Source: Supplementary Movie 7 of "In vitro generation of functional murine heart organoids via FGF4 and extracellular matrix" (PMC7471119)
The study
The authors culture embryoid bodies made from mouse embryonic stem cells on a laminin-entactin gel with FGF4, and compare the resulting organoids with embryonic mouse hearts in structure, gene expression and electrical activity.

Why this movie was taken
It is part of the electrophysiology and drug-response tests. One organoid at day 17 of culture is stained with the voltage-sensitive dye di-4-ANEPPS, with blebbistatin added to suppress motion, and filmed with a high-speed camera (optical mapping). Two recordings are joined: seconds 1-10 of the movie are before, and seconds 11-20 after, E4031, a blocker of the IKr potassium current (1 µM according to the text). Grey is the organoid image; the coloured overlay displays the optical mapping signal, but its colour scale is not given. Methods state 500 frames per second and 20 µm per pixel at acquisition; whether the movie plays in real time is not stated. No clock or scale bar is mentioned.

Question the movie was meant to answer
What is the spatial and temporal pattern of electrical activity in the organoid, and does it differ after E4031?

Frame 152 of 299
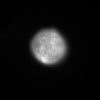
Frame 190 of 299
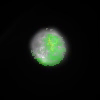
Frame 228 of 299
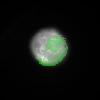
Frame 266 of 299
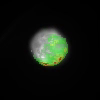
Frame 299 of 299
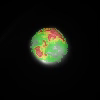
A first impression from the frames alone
Cycle length and crossing time lengthen together, at roughly two to one, as if a wave were circling the ball through its hidden face. Seen: starts fall near frames 172, 183, 197, 215, 234, 253, 274 and 295, so intervals run about 11, 14, 18, 19, 19, 21 and 21 frames. The delay from flank to far half grows from about 4 to 8-9 frames. Each wave enters at a margin. Strong or weak signal then lingers along the opposite rim (frames 247, 266) before the flank fires again. Established: in re-entry the cycle length equals the circuit time, so slower conduction lengthens the cycle; an independent pacemaker has no need to follow crossing time. Inference: the visible face may be about half of a closed path, and its early 'rests' may be the times when the wave is behind the ball. The notes preferred a repeating focus because of those rests, but rests seen on one face of a sphere cannot exclude circulation. The first beat, after a long pause and with faster crossing, could be the initiating beat. A slowing focus with separately failing conduction remains a full alternative.

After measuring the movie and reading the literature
Slowing beats and growing lag after E4031
After a potassium-channel blocker, one mouse heart organoid fires a run of beats in which both the time between beats and the time to cross the visible face grow, but a one-sided view cannot say whether a wave is circling the ball or a firing site is slowing down.

What cannot be tested comes first: the far side of this ball was not filmed, nothing was paced or cut, and there is one drug run in one organoid.

After E4031 the organoid is quiet for 20 frames, then fires from the left flank in 8 of 8 starts. Intervals lengthen from 11 to 21 frames. The lag to the opposite half grows from about 1 to 8 frames over four beats and then stays level. The published trace of the same run shows the same slowing and sets the clock at about 27 ms per frame. The run thus slows from about 290 to 570 ms per beat, close to the 600 ms control rhythm. In 7 of 7 control beats the face is crossed in 1.0-1.4 frames.

The coupling is better than a shared trend alone: with a straight trend removed, r is 0.91 (p 0.003, 7 beats). That speaks for a link and against my focal reading. But two curves that both rise and level off leave similar residuals; in beats 4-7 the raw correlation is -0.52, and the ratio is never a steady two to one.

The slowing is local. The right third fires within 1.2-1.6 frames in 7 of 7 beats, while a step at an oblique boundary grows to 3.4 frames at beat 5 and then eases. It grows although the tissue has longer to recover; a progressive change such as depolarisation is inference.

Is a wave circling? Over all beats the next left start follows the right half with less spread than left-to-left intervals, but not in beats 4-7. On beat 1 the return takes 3 to 13 times as long as the crossing, depending on the measure. Winding around the face is zero in 7 of 7 beats on two inner rings, where a synthetic rotor gives 1; on the noisy limb it is zero in 5 of 7. No net rotation lies within the face; paired pivots could hide behind it. The lingering rim is mostly flicker present before the first beat.

I put a slowing focal or triggered source with a developing delay at 50%, hidden-face re-entry at 30%, reflection at 15%, artefact at 5%. The paper reports tachyarrhythmia and changed propagation and plots the slowing without comment; its map spans about 100 ms and cannot show beats 3-7. Re-entry under E-4031 is known in human tissue sheets (PMC5715012). New here is the joint slowing in one organoid. Whole-surface electrodes, already made for organoids, would decide it. The observation mostly stands; its mechanism is open.

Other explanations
1. Re-entry returning through the hidden face (about 30%). For: the coupling tests above; delay and return time rise together (r 0.70-0.90); size permits it (about 0.74 mm diameter, 2.3 mm circumference, 560 ms per turn, about 4 mm/s: inference). Against: crossing and return are unequal, most at beat 1: 1.0 against 9.8 frames by halves (5- to 13-fold over settings), but only 2.9 against 8.5, threefold, on the ring, so my earlier 'tenfold' was too strong; delay flat in beats 4-7; no return front seen. Geometry: winding number around the face is zero in 7 of 7 beats on both inner rings; a synthetic rotor gives 1. On the noisy limb ring 5 of 7 are zero and 2 (beats 2 and 7) give -1, driven by late outliers at top-rim sectors. So no net rotation lies inside the face; paired pivots on the hidden side or at the limb remain possible.
2. Reflection or retriggering by the late right half (about 15%). For: return time 9.5-14 frames over all beats. Against: return is not constant in beats 4-7; no direct evidence.
3. Chance agreement of two trends, with no link: included in the 50%; weakened but not excluded by detrending (n=7).
4. Display artefact for the timing (about 5%): Fig. 10d plots the same beats independently and onsets are stable to threshold.

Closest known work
Nearest, opened: PMC5715012, E-4031 in 3D human iPS cardiac tissue sheets, tachyarrhythmia with spiral-wave re-entry seen directly by motion imaging; conduction velocity unchanged by the drug. Same: IKr block, 3D stem-cell tissue, re-entry. Differs: flat sheet. What is left as new: the beat-by-beat joint growth of interval and local delay in one ball-shaped mouse organoid.
Opened: PMC7070090, PMC7031392, circulating waves in hiPSC rings, period tied to perimeter and speed; no drug, circuit visible.
Opened: PMC11838751, whole-surface electrode mapping of cardiac organoids; 1 uM E-4031 lowered beat rate by 34% and lengthened field potential; no re-entry in the passages read.
Opened: PMC3396384, E-4031 afterdepolarisations or depolarisation in hiPSC clusters; supports the focal reading.
Abstract only: PMC6004038, micro-re-entry in HL1-6 monolayers.

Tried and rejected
Rim return front: flicker only, also before the first beat. Registration of control to post image: about 30 degrees, r 0.72, mirror 0.68, so origin sites cannot be matched reliably. Two false pairings from a minor right-side peak at frame 274 spoiled statistics at axes 20 and 35; redone in a check. Limb-ring winding: 2 of 7 nonzero, from outlier sectors. My 'tenfold asymmetry' cut to a range of 3- to 13-fold. 'Step delay keeps growing' narrowed: it peaks at beat 5. Frames 13 and 149 nearly repeat the frame before; neither touches a post-drug beat.

